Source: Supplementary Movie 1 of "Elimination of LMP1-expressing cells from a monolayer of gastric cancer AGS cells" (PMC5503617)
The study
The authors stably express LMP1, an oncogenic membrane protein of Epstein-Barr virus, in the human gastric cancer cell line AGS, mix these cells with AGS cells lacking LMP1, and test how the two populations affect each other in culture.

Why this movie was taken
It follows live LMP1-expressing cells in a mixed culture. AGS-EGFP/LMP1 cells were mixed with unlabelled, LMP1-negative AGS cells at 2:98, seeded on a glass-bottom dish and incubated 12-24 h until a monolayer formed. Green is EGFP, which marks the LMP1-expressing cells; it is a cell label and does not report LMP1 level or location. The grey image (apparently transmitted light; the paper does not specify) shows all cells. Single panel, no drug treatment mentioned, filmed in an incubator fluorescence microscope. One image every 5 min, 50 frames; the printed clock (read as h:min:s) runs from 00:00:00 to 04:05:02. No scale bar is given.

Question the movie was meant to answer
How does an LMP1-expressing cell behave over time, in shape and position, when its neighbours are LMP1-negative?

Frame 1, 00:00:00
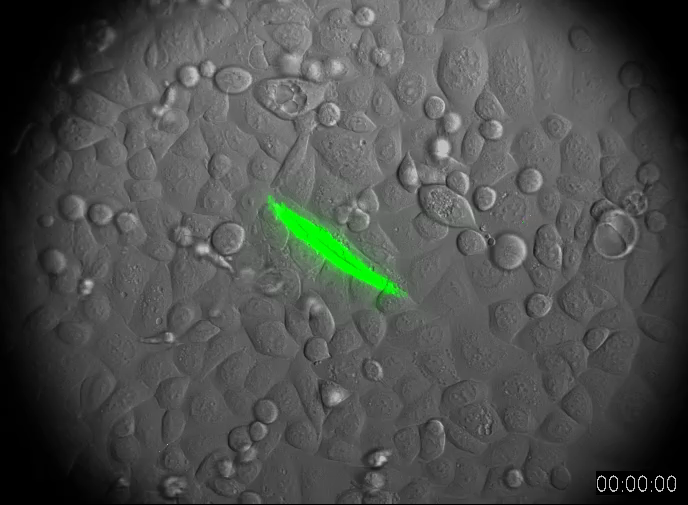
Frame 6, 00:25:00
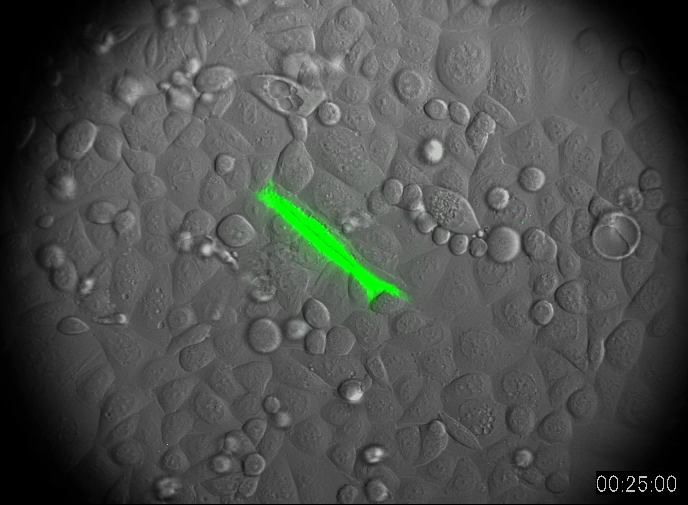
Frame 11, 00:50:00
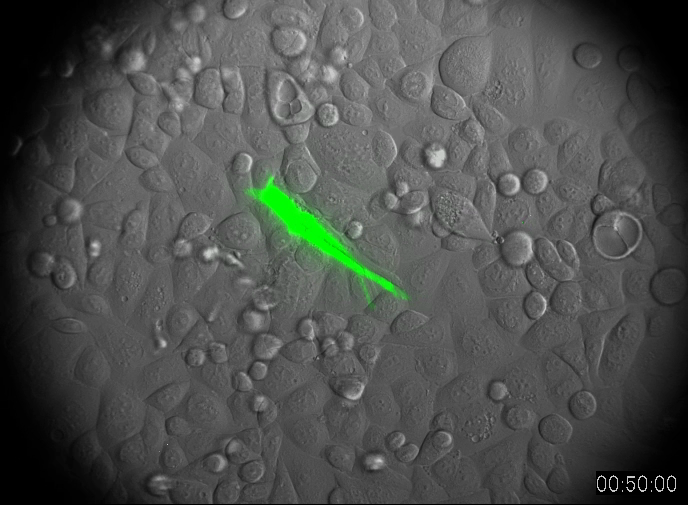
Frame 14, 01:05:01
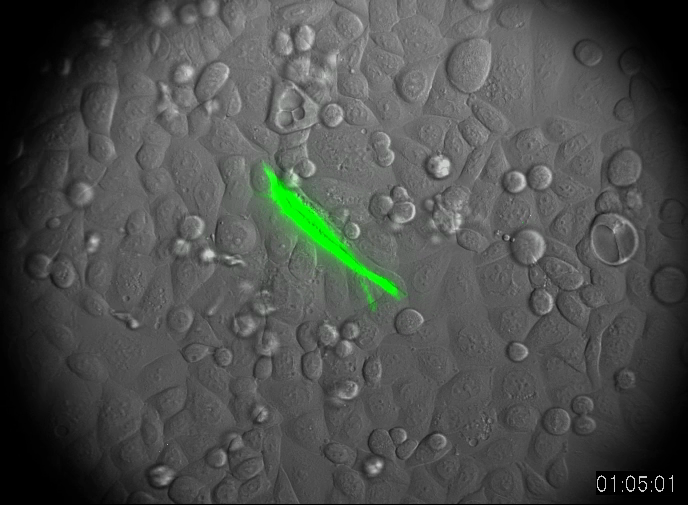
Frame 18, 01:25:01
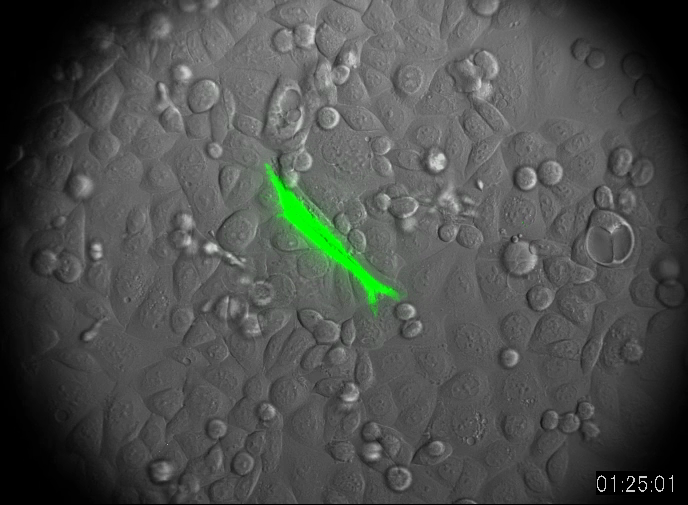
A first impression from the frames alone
The LMP1 cell may have lain on top of the sheet long before it left. The spindle spans several neighbours, large flat outlines seem to continue around or under it, and after the 01:30 recoil and the 03:10 loss no hole appears; a flat nucleated cell already occupies the site. Closure of a full cell-sized gap within 5 min would be fast. Inference: the visible exit may be the last stage of a much earlier move to the apical surface, so rounding would mark detachment from neighbours rather than from glass.

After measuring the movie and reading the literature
No lasting hole when one LMP1 cell left
When one cell carrying a virus cancer protein pulled in and then vanished from a cell sheet, no lasting hole was seen, but the movie has no depth information and cannot show whether neighbours were already under it or moved in between the 5-minute frames.

The movie cannot decide whether this LMP1 cell lay on the sheet long before it left. That needs height over time. The file holds one cell, one plane and an opaque green overlay, and there is no other movie.

What is seen is modest. The spindle contracts in steps and is gone at frame 39, without stage drift. In 3 of 3 uncovering events of this one cell no open hole persists. After the first recoil the ground looks ordinary at once: 57% and 77% of random placements are as smooth or smoother. The last site is different, unusually smooth at frames 39 and 40 (7% and 9%) and ordinary by frame 43. Compression may add to this, and the texture measure gave a very low score to only one of three patches I chose as smooth by eye.

A nucleus lies inside the vacated ground at first clear sight in 2 of 3 events. One is the reader's flat nucleated cell at frame 39, which I first placed too far out; it fills the left of the site, not the centre. In the first event a nucleus seems to move in from outside, which goes against prior cover there. One neighbour nucleus, seen at frame 30, overlaps earlier footprints by 22-71% at its frame-29 position. These are upper estimates.

During frames 1-18, borders run parallel to one flank and are lost at the other, so passage beneath is not shown. Neighbour inrush is clear in one recoil interval (19->20). A quiet interval also falls below 0.05, the other recoil intervals do not, and the final loss shows none. Patch tracking found no separation.

My preferred reading is stepwise contraction with partial underlap late on and quick filling (about 50%). Closure only after departure is about 25%, raised because the last site starts smooth. On top from frame 1 is about 15%, and an interleaved position about 10%. Underlap itself, its cause and any role for LMP1 are untested.

The paper reports apical extrusion and shows this cell in Fig 3B, but skips the minutes in which the last site fills. Its z-sections are fixed, its movie legend puts travel above the sheet after extrusion, and the other mixed-culture figures are fixed top views without height. The nearest known result is early basal closure beneath apoptotic MDCK cells. What would be new is one LMP1 example, not established here. Live z-stacks with labelled neighbour membranes would decide it.

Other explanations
1. On top along its whole length from frame 1 (the reader's reading; about 15%). For: ordinary texture at once after the first recoil (57% and 77% of placements); lower-left borders lost at the edge; no net inward motion at 38->39. Against: borders parallel to the other flank; wedge and converging edges at the tip; a nucleus that appears to shift in from outside during the first recoil. Halo brightness 3 px out is 32-36 at the frames sampled from 1 to 36 and 41 at frame 38, so it gives no sign either way.
2. In plane and touching glass until its last minutes, neighbours closing everything afterwards (about 25%, raised). For: final site unusually smooth at frames 39-40 (7% and 9% of placements) and ordinary by 43; patch matches of up to 7-12 px in 5 min. Against: a nucleus already inside at frame 39 and no inward flow at 38->39.
3. Interleaved over some neighbours and under others (about 10%). One plane cannot exclude it; the loss from view argues against wholly under.
Artefact: glare, saturation and compression affect overlap and smoothness. They do not produce the contraction.

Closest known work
NEAREST, PMC7810754 (opened, passages): MDCK neighbours of laser-induced apoptotic cells send lamellipodia underneath the dying cell and close the base early. Same idea: base covered before the cell is gone. Differs: apoptotic, MDCK, z-resolved actin. Left as new: at most one AGS/LMP1 example, unproven here.
PMC5503617 (opened): source; apical extrusion and travel above the sheet after extrusion; no timing of basal detachment.
PMC7349681 (opened, passages): review of neighbours extending under apoptotic cells.
PMC6548300 (opened, passages): RasV12 MDCK cells dropped on normal sheets stay on top as round clusters without spreading; mildly against a spread spindle wholly on top. Fixed at 24 h.
PMC6224566 (abstract only): vSrc cells in zebrafish extrude by a pseudo-cytokinetic ring; different mechanism.

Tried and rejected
Image beneath the green: not recoverable. Halo as a height sign: uninformative. Pixel-percentile texture: replaced by random placement, with an imperfect positive control, 1 of 3 eye-picked patches scoring very low. Inrush by flow and patches: one clear recoil interval, one quiet interval also below 0.05, none at the final loss. The 0.94 px flow value at 17->18 in my first report rested on 33 vacated px and is withdrawn as evidence. Vacated totals in a check included the dark image border and were redone in a check. The dividing neighbour beside the spindle did not test height.

